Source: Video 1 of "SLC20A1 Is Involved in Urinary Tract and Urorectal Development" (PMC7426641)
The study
The authors inject zebrafish eggs with a morpholino against slc20a1a, the fish counterpart of human SLC20A1, or with a control morpholino. They grade the larvae by outward appearance (G I, normal-looking, to G IV, severe) and examine the kidney, cloaca and hindgut.

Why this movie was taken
It is one of two representative fluorescence videos of the Sulforhodamine 101 (SR101) assay. Living larvae, about 5 days old, were kept for 1 h in 0.02 mM SR101, a red fluorescent dye that labels the contents of the intestine, then washed three times for 10 min and imaged. Single red-channel view. In zebrafish larvae the gut opens at the cloaca. No label tells which injection group or grade this larva belongs to. Frame interval, total time and scale are not given; the paper says larvae were watched for several minutes up to 1 h.

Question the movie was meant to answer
What happens over time to the dye-labelled gut contents at the cloacal end of the intestine?

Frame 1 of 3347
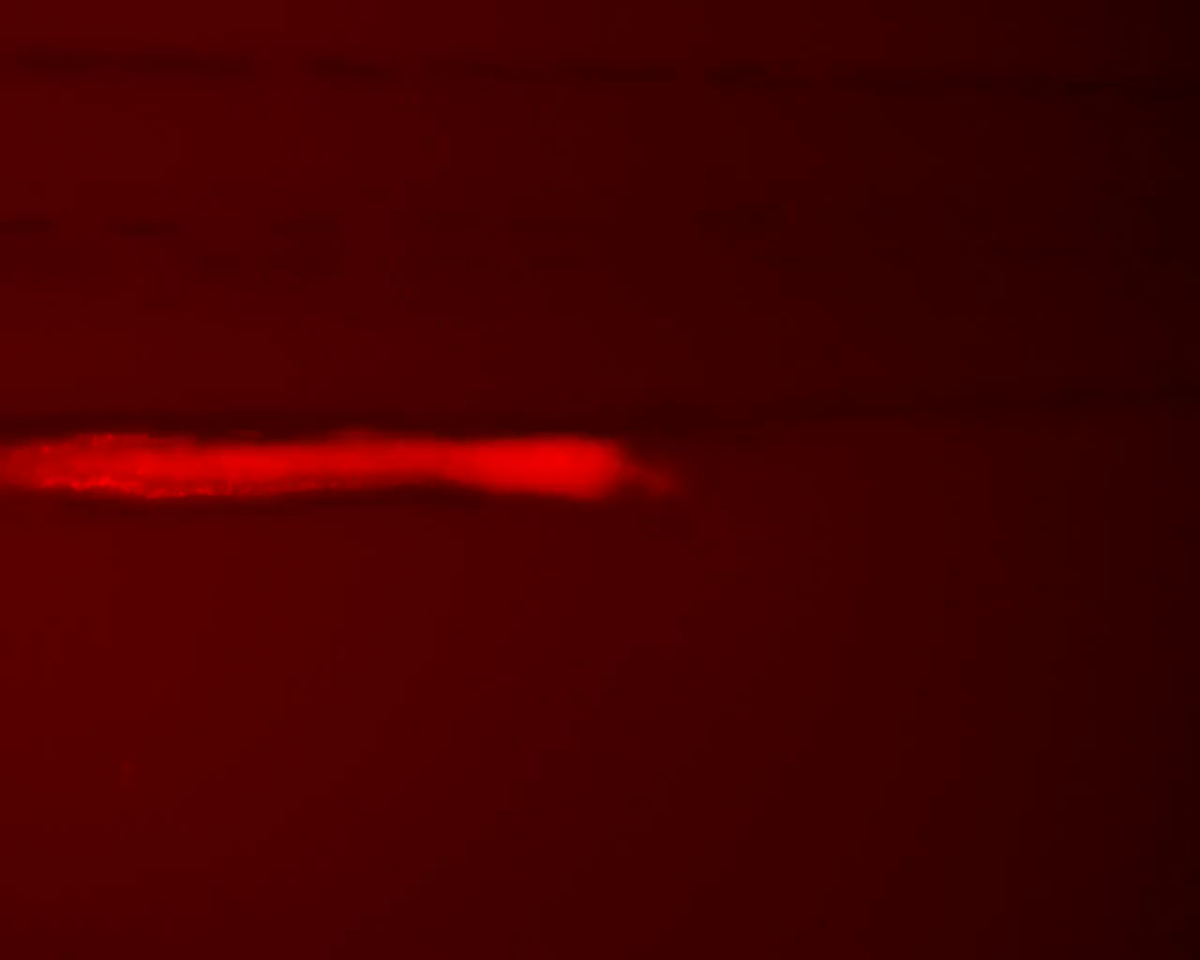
The hindgut of this roughly 5-day-old larva is full and closed at its outlet, or nearly so. SR101 marks the lumen's contents, probably swallowed with the bath water, and they form a continuous column that ends bluntly just before the cloaca. Only a faint, narrow wisp tapers on from that end, probably dye in the narrow terminal canal leading to the opening; no plume has escaped into the water.

The gut here is an epithelial tube wrapped in smooth muscle. In other zebrafish larvae of this age, enteric neurons and pacemaker-like cells coordinate waves of contraction that mix the contents and push them tailward, and the outlet relaxes intermittently to let them out. Further forward, bright granules line the edges of the column, especially ventrally. They may be dye held between mucosal folds or taken up by enterocytes; in other work, lysosome-rich enterocytes of the posterior mid-intestine absorb luminal material this way. The interrupted dark lines along the trunk are probably melanophore stripes.

The assay asks whether this gut can move and expel its contents, which needs both motility and an open cloaca. A full hindgut fits normal storage between expulsions as well as obstruction, so one frame cannot decide, and the larva's injection group is unknown.

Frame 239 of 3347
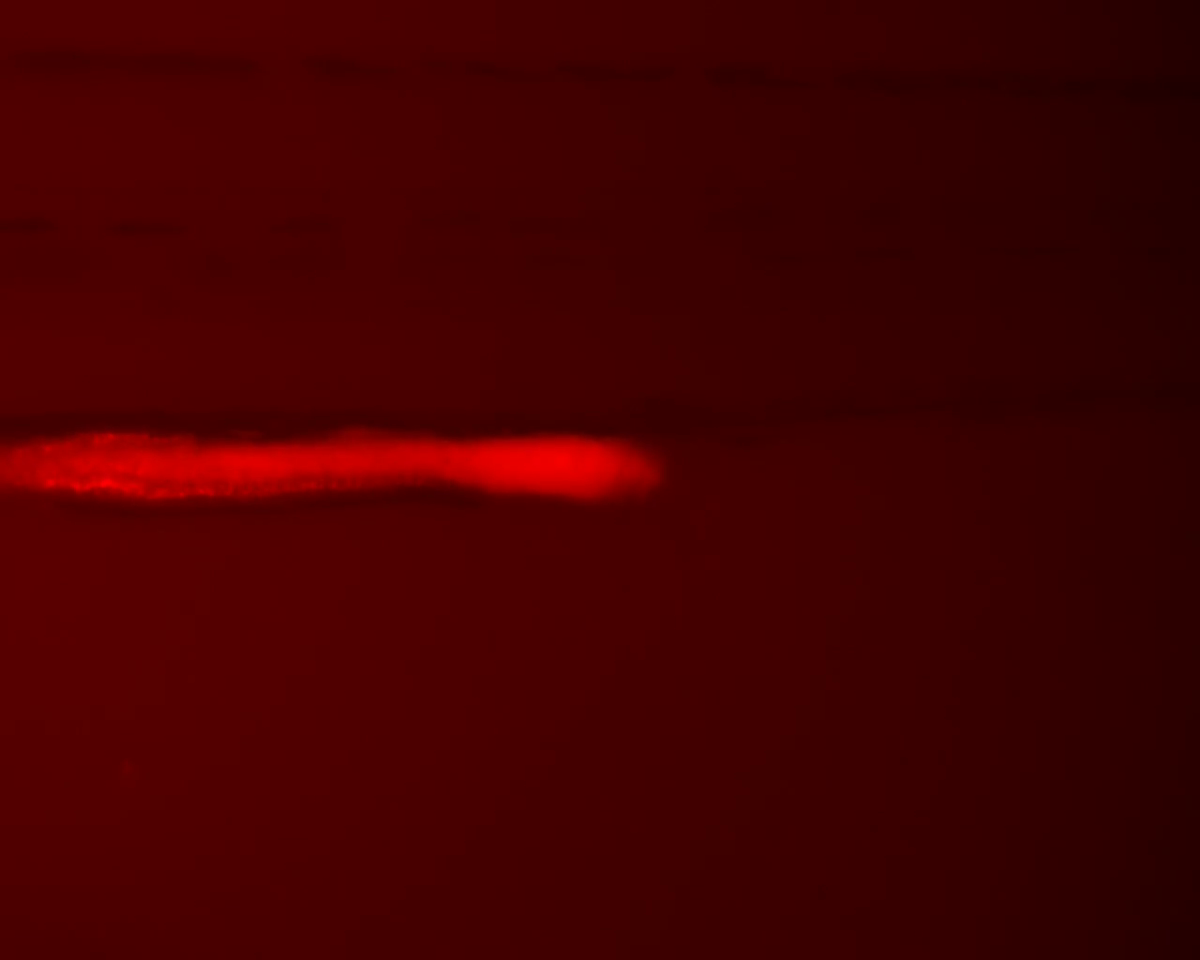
The hindgut is gradually reshaping its outlet without emptying. The narrow terminal segment fills with SR101-labelled contents: the faint wisp broadens and brightens until it merges with the column, turning the blunt end into a rounded taper. Meanwhile its tip draws slightly headward, so the segment becomes shorter and wider. This supports the wisp being luminal dye continuous with the gut rather than dye lost to the water.

The change is gradual and confined to the last stretch. The rest of the column, including its slight waist, and the pigment stripes hold their places, so neither whole-body movement nor a travelling contraction explains it. Probably the wall near the outlet relaxes and lets contents in while the final opening stays shut, or longitudinal muscle shortens the terminal segment; a small tilt of this region could contribute.

No dye appears beyond the cloaca. The outlet region can therefore change shape, but whether it can open remains untested.

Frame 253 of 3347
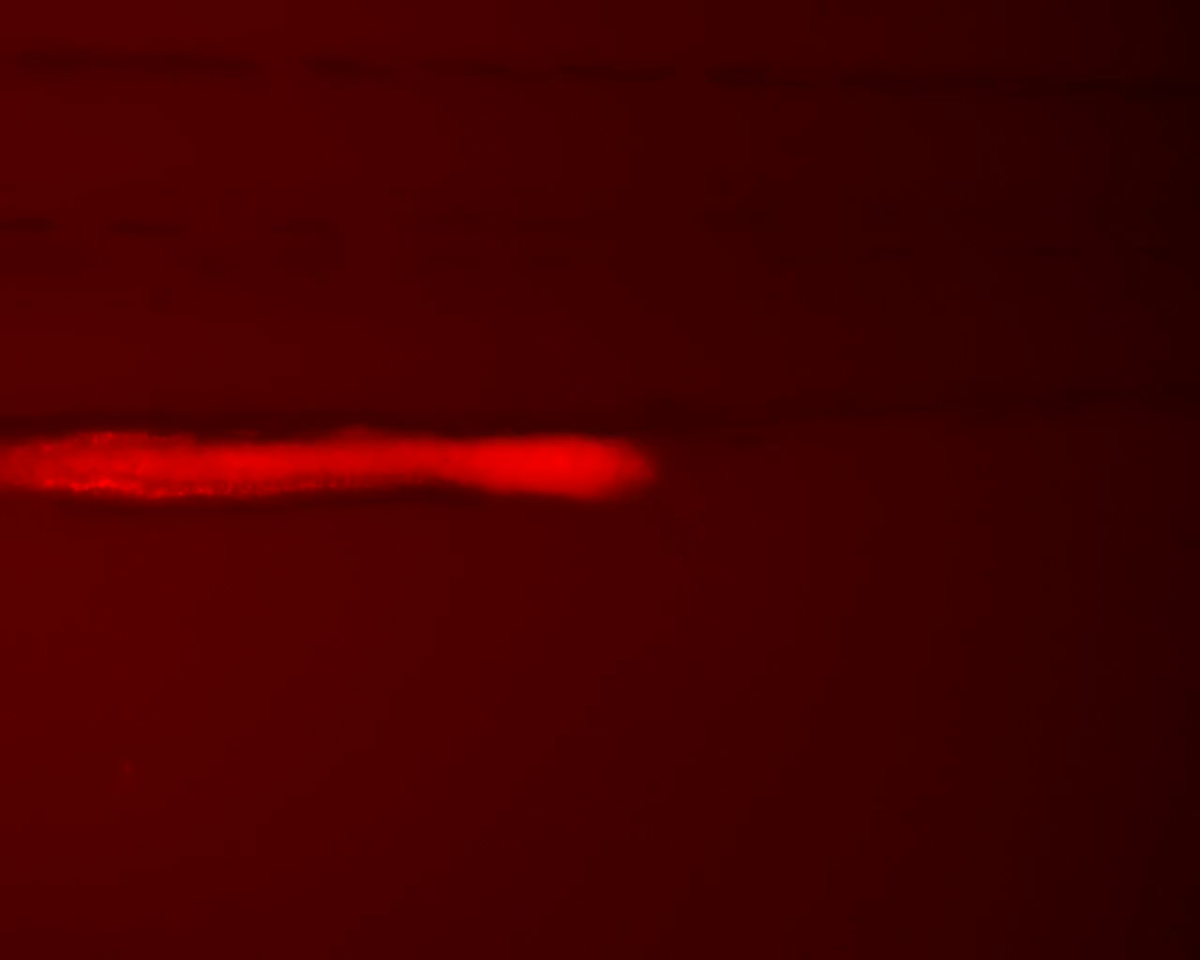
The terminal hindgut continues its slow change and still holds its contents. The tip of the SR101-labelled column has drawn slightly headward, its ventral edge a little more than its dorsal one, and its faint end merges into a more compact, blunt cone. The recording refreshes this region in steps here, so a small jump late in the interval says nothing about how fast the tissue moved. The waist, the marginal granules and the pigment stripes stay in place, so the movement remains confined to the outlet region and no contraction wave reaches it from further forward.

Because the tip retreats while no dye appears beyond the cloaca, the contents are not being pushed out here. Probably the last stretch of wall is shortening, or the terminal canal is closing from its outer end and squeezing a little fluid back into the wider lumen; a slight tilt could look similar. The retreat fits less well with simple filling by pressure from ahead, which I suggested earlier, since that alone should advance the tip tailward. Whether the cloaca can open is still undecided.

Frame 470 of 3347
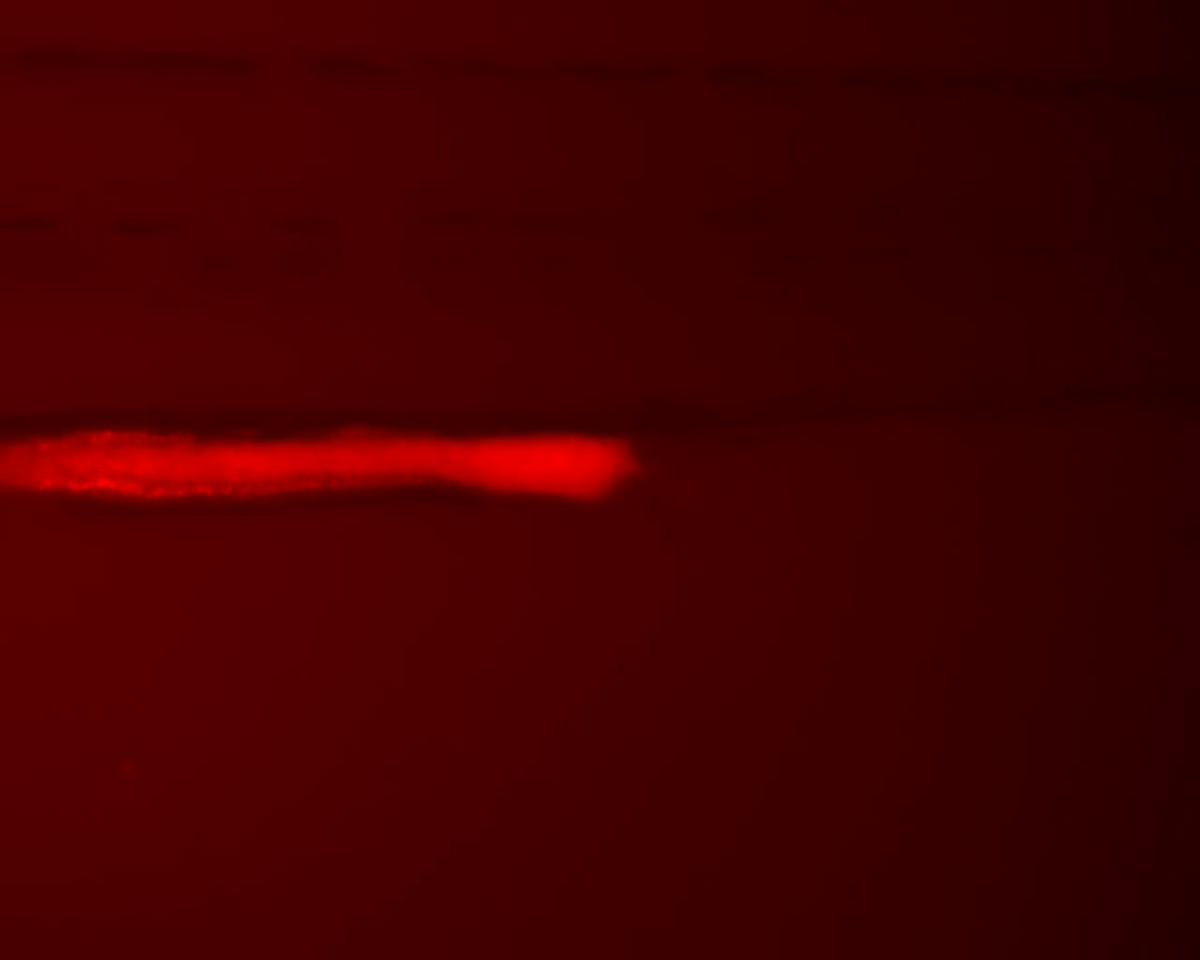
The outlet of the hindgut keeps drawing back from the opening rather than releasing its contents. The tip of the SR101-labelled column retreats furthest and leaves a short point on a squarer end. The ventral shoulder of the terminal bulge moves headward with it, while the brightest, dorsal part of the bulge hardly moves. The end is therefore shortening as a whole, most strongly on its ventral side.

Narrowing of the terminal canal from its outer end, which would push a little fluid back into the wider lumen, explains the lost taper. It does not by itself explain the moving shoulder, so shortening of the terminal wall or inward squeezing beside the ventral shoulder probably contributes. Sustained muscle tone around the outlet is the likely cause, though the wall itself is not visible and slow recoil of passive tissue is possible. A tilt of the whole larva is unlikely, because the pigment stripes hold still.

The waist and marginal granules also hold still, so no propulsive wave arrives, and no dye appears beyond the cloaca. A tightly held outlet and an obstructed one still look alike.

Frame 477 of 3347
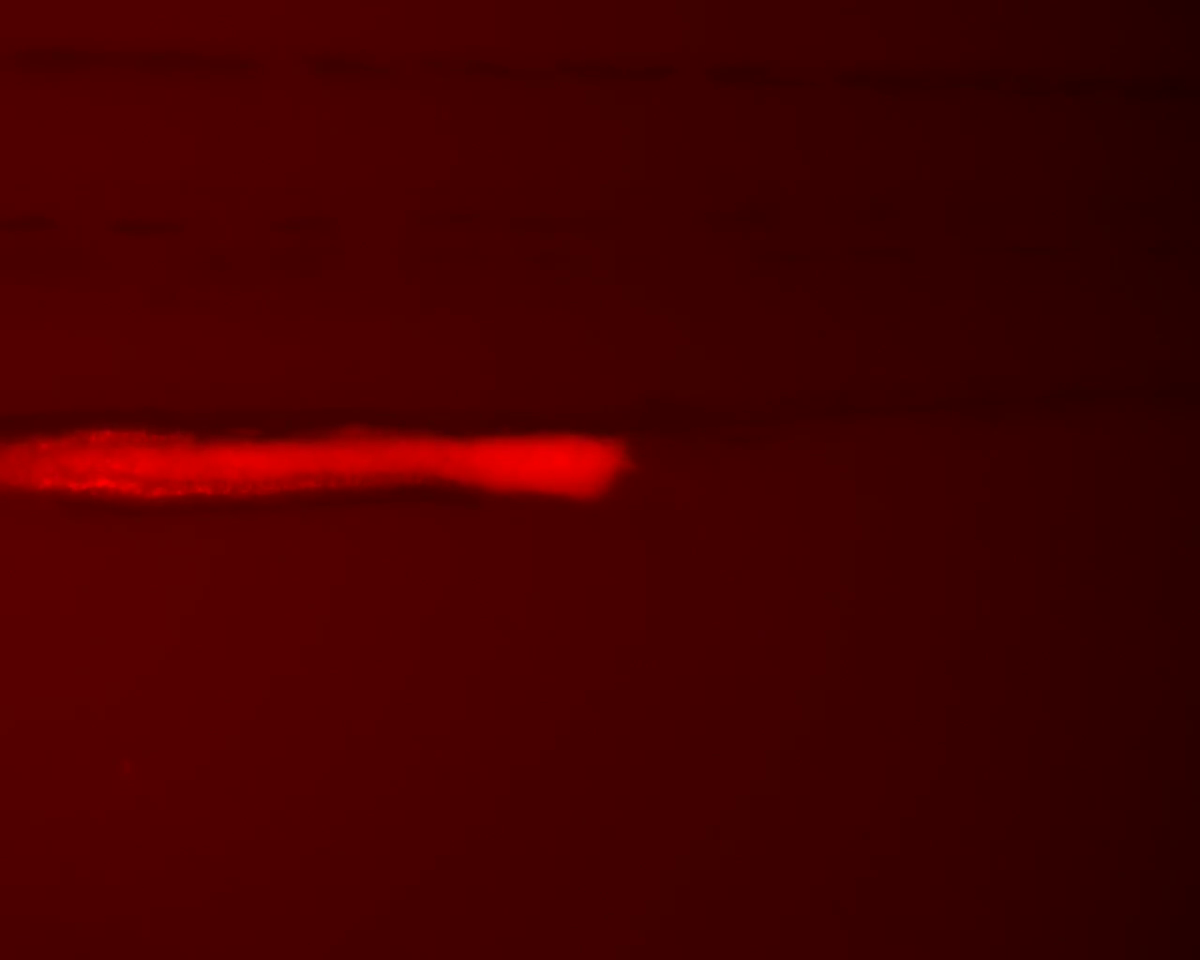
The last stretch of hindgut continues the same slow headward retreat, and no new event can be recognised in these few frames. The blunt end of the SR101-labelled column does appear to jump back at once, tip and both shoulders together. The recording holds the picture almost still between refreshes here, however, so the jump is drift accumulated since the last refresh and cannot be read as a muscle twitch.

What the step does show is that the tip and both shoulders have moved together while the marginal granules, the dorsal bump ahead of the waist and the pigment stripes hold still. The terminal segment itself therefore shortens or is squeezed back, and the larva has not moved. Longitudinal muscle in the terminal wall is one possible driver; circular contraction just outside the column's end could push the dye back in a similar way.

No dye passes the cloaca: the contents of the outlet region go the wrong way for expulsion.

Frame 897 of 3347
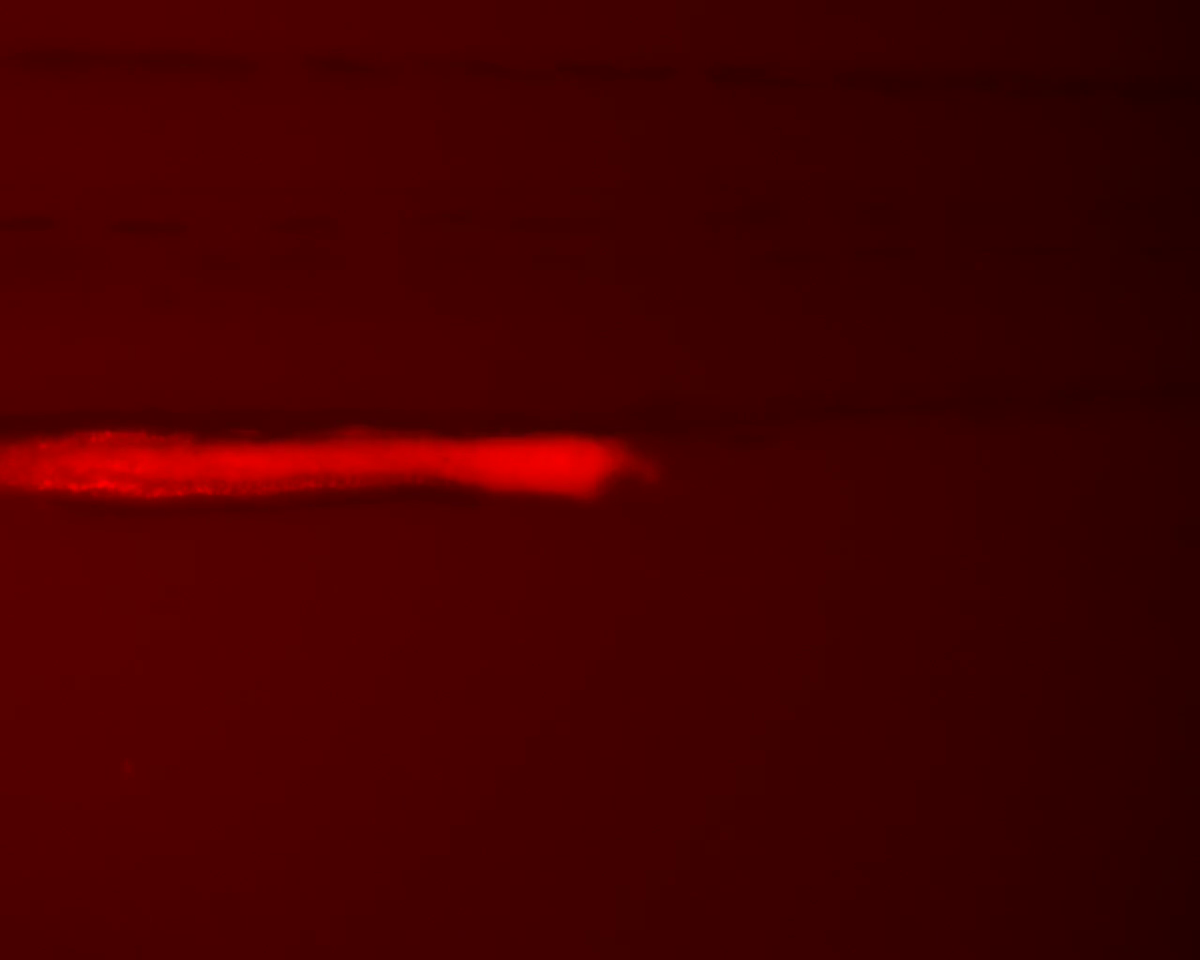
The terminal canal is letting gut contents back in, reversing the earlier retreat. At first the end of the SR101-labelled column keeps reshaping slowly: its ventral shoulder draws headward while the dorsal corner stays put, leaving an oblique end. A very faint thread then appears beyond that corner, and late in the interval it brightens into a short strand curving ventrally and tailward, the direction expected for the cloacal opening.

Probably circular muscle around the canal relaxes and pressure in the full hindgut pushes a little fluid into it, while the wall beside the ventral shoulder still squeezes inward. The waist and marginal granules hold still, so no arriving propulsive wave is visible.

The canal's narrowing is therefore reversible, which argues against a fixed block at the column's blunt end and for changing tone there. The strand stays attached and does not spread as a plume, so it fits dye inside the canal; a slight leak at the opening is possible, but expulsion is not shown.

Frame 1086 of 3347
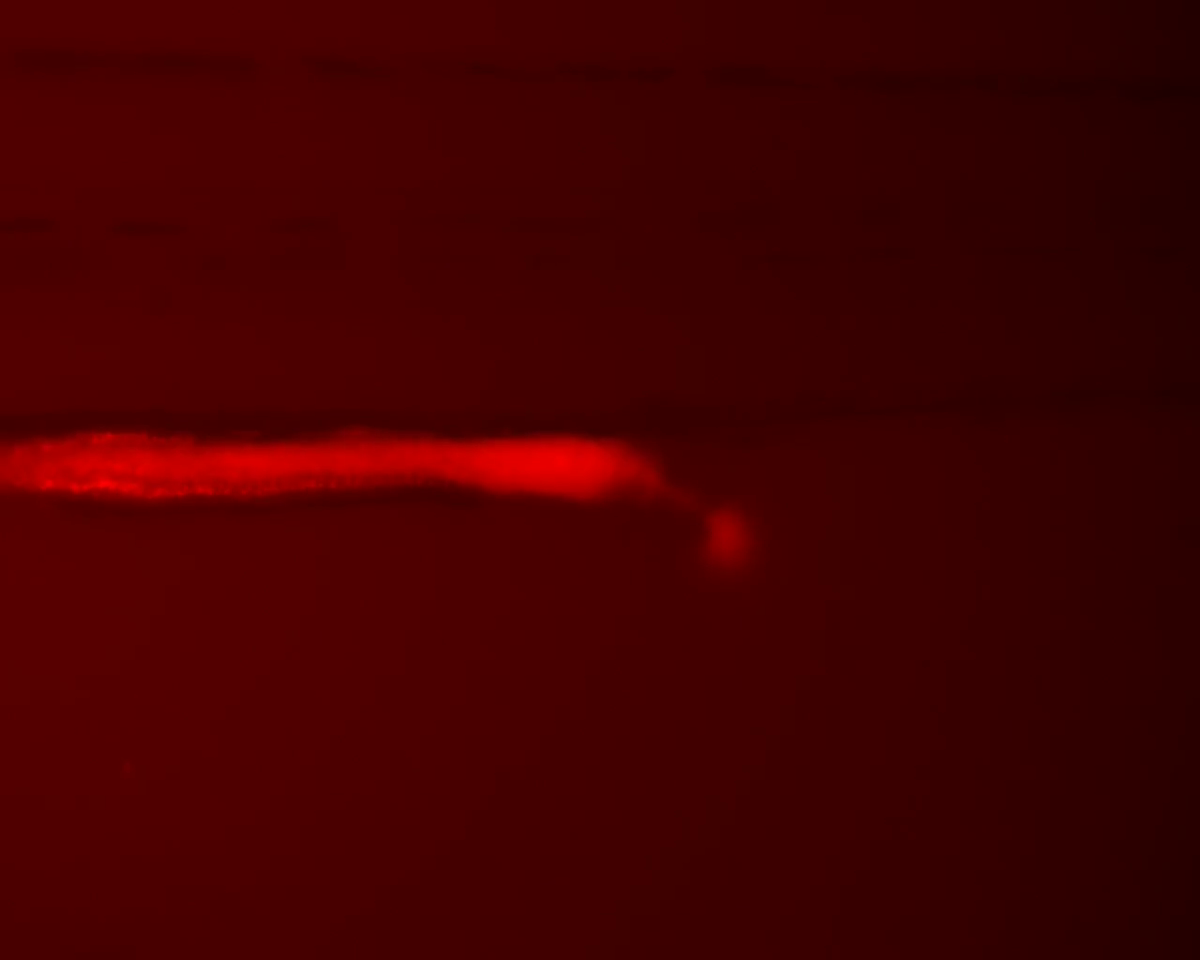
The hindgut now appears to release some of its contents through the cloaca, the first sign in this movie that the outlet is patent. First the canal's entrance fills slowly: the strand thickens and the notch beside the ventral shoulder fills in, making a broader taper. Then a fine thread of SR101 runs ventrally and tailward and ends in a small spot, which swells over the rest of the interval into a soft-edged cloud while the thread persists.

The thread probably traces the narrow terminal canal, and the cloud is probably fluid collecting just outside the opening. Dye pooling in a distensible last chamber could look similar, since the body margin is not visible there.

No contraction wave arrives from further forward, so stored pressure or general wall tone probably drives the flow as outlet muscle relaxes. As the cloud grows, the column begins to lose signal by a similar small amount, about one twentieth, spread along its length: the whole visible gut is starting to drain slowly through a partly open canal. A complete block now looks unlikely; a narrowed outlet remains possible.

